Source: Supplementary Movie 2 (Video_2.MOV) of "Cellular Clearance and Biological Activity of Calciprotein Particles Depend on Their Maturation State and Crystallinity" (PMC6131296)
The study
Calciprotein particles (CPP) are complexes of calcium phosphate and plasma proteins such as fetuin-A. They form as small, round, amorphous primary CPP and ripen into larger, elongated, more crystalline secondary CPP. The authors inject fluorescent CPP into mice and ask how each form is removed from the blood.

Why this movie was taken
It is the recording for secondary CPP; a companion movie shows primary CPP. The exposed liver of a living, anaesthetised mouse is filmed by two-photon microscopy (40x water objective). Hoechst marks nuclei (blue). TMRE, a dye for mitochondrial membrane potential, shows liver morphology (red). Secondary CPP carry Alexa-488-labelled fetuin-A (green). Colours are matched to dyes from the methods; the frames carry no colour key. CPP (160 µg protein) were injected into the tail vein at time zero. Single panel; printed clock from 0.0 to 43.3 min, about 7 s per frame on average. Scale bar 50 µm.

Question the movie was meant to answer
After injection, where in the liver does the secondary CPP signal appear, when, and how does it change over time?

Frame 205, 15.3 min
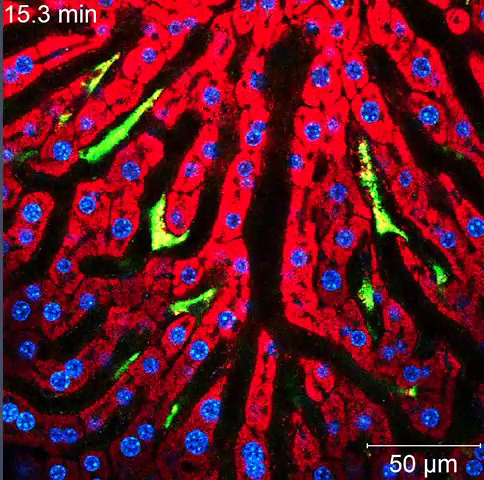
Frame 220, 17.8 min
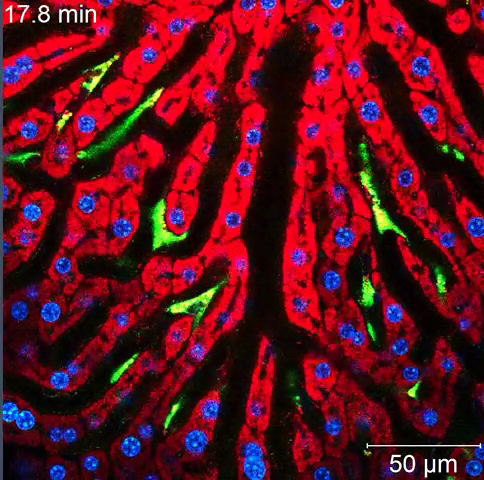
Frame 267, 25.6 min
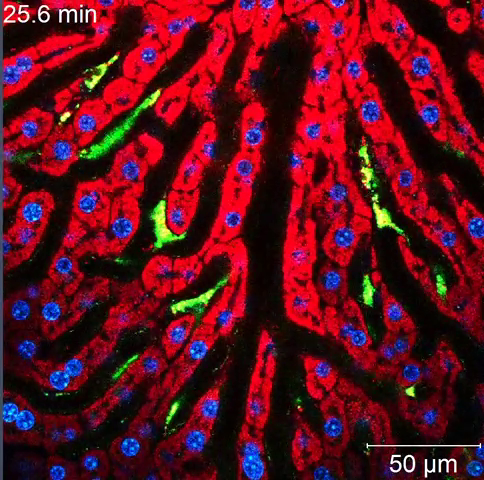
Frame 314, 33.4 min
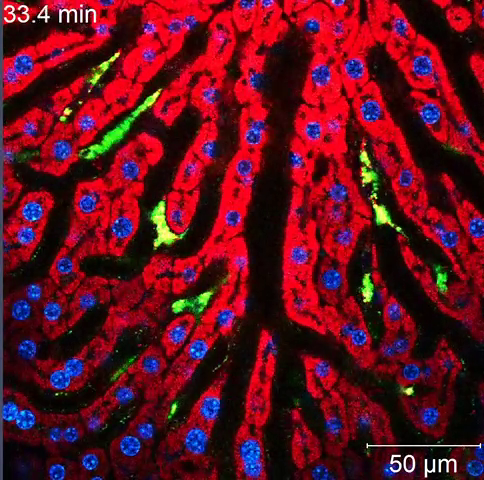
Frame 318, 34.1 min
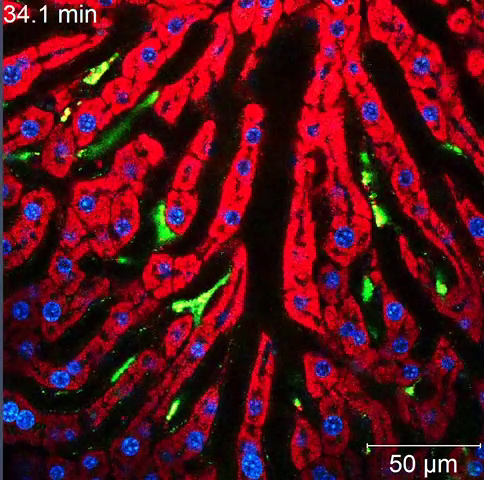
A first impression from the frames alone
A second, slow phase puts beaded fetuin-A on the sinusoid wall after the fast cellular capture is over. Fine static specks along sinusoid edges become more abundant from about 15-20 min, when few moving particles remain in the large vessel. This timing suggests a different cargo from the first phase, for example soluble or very small labelled complexes left in the lumen haze, or label shed by the first cells. Slow endothelial scavenging is plausible because liver endothelium carries scavenger receptors, but thin macrophage processes would look similar.

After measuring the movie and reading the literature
Late specks line liver sinusoids, as already plotted
In one movie, after liver macrophages grab injected mineral-protein particles within minutes, small green specks slowly build up along the sinusoid edges from about 10 minutes on; the source paper already plots this as late uptake by the endothelium, and the movie shows neither the cell type nor the form of the label.

What cannot be tested comes first. No marker identifies endothelium in the living liver, mineral and protein share one colour, and no monomer-only or uninjected movie is supplied. Cell type and cargo are therefore inferences.

What is seen, in one movie, is two steps. Within minutes elongated cells in the sinusoids, Kupffer cells by shape and by the paper's assignment, fill with label, and discrete moving particles become rare by about 15 min. Beaded specks then appear on sinusoid edges that were nearly dark. With bright cells and nuclei excluded, edge specks number 4 before injection, 5-10 at 1-8 min, 19-22 at 8-15 min, 27-29 at 16-28 min and 36-44 later. The increase survives choosing frames that best match either the early or the late plane, and specks recur in place far more than chance, 0.30-0.63 against at most 0.023. So the first reader's specks are real, starting at about 8-15 min.

Three measurements narrow this. On the lumen side, more than 5 um from bright cells, specks go from 3-6 to 10-14 by 15 min and then stay at 9-16. Most later additions lie on the tissue side or near bright cells, while hepatocyte granules also rise. Specks chosen at 8-16 min fade from 18.3 to 10.2. The brightness rise after 24 min comes from loci chosen late and is biased. Blue/green contrast places late specks between captured label and hepatocyte granules, so some late spots may be autofluorescence.

The source paper already reports the phase: secondary CPP reach LSEC 'only later ~25 min after injection', and Figure 3C plots an LSEC ROI rising after about 20 min. Its marker sections are from 10 min, so they do not test this phase.

The reader's idea of a different cargo stays open. A low lumen haze persists, and later work from the group finds calciprotein monomers in LSEC. Against free fetuin-A, monomer was not detected in liver at 10 min and endothelial cultures took up little or none. Slow uptake of secondary CPP themselves is equally plausible. The primary-CPP movie cannot decide, because hepatocyte granules rise about five-fold there.

Verdict: real, already in the source paper; cell type and cargo unproven; low interest. Two colours on mineral and protein with a monomer control, imaged to 45 min, would decide it.

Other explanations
1. Cargo is secondary CPP slowly endocytosed by endothelium. For: aortic endothelium takes secondary CPP up slowly over 120 min, HUVEC a little. Against: few discrete moving particles after 15 min, though unresolved ones could form the haze. About 35%. 
2. Cargo is soluble or very small complexes (CPM, residual primary CPP, free fetuin-A). For: haze persists; CPM found in LSEC at 10 min. Against: monomer undetectable in liver at 10 min, none in HUVEC, only small amounts in LSEC; the primary-CPP movie gives weak support only. Monomer alone unlikely. About 25%. 
3. Label shed by Kupffer cells. For: bright-cell signal in a fixed mask falls from 164 to 93, and part of the late increase is near bright cells. Against: all late specks are not significantly nearer bright cells than edge pixels (5.7 vs 6.3 um, p=0.21). Clipping, bleaching and reshaping confound the loss; the paper's Kupffer curve also plateaus near 4100. About 15%. 
4. Thin Kupffer processes or fragments: 9-16 late specks lie more than 5 um from any bright cell on the lumen side, but dim processes would be missed. About 12%. 
5. Autofluorescent or hepatocyte-border granules. For: tissue-side specks and hepatocyte granules rise together late. Against: blue/green contrast of late edge specks 0.53, between captured label (0.34-0.41) and hepatocyte granules (0.66, only 4 spots). About 13% as main cause in Movie 2; substantial in Movie 1. 
6. Focus drift: rise survives both plane choices; may add to the 8-15 min step.

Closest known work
Nearest: PMC6131296 (source; opened), same movie, same late wall signal, same LSEC reading. Left over: only the beaded, non-uniform form and the untested cargo question. PMC8116800 (passages opened): same group; CPM in LSEC at 10 min, monomer not detected in liver, cultured LSEC take small amounts of monomer and about twice as much CPM; no test of late uptake after CPP-2. PMC4168844 (passages opened): coating decides LSEC versus Kupffer capture of nanocrystals at 30 min; single time point. PMC7694354, PMC10625979, PMC5256111: search openings only; general LSEC scavenging.

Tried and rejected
A low-threshold spot count was rejected: 129 edge spots before injection, i.e. texture; it rose only to 161. My first reading, 'main rise after 24 min', is withdrawn as a statement about lumen-side speck number: away from bright cells that number is flat after about 15 min. The late steepening rests on brightness at late-chosen loci, which is biased, on total edge counts that include tissue-side spots, and on the paper's own ROI. Spread from Kupffer cells: no significant proximity. Position: horizontal distribution differs from the edge (p=0.005), vertical does not (p=0.60); not interpreted. Kupffer signal loss not used as mass balance. Movie 1 not counted as a clean repeat.

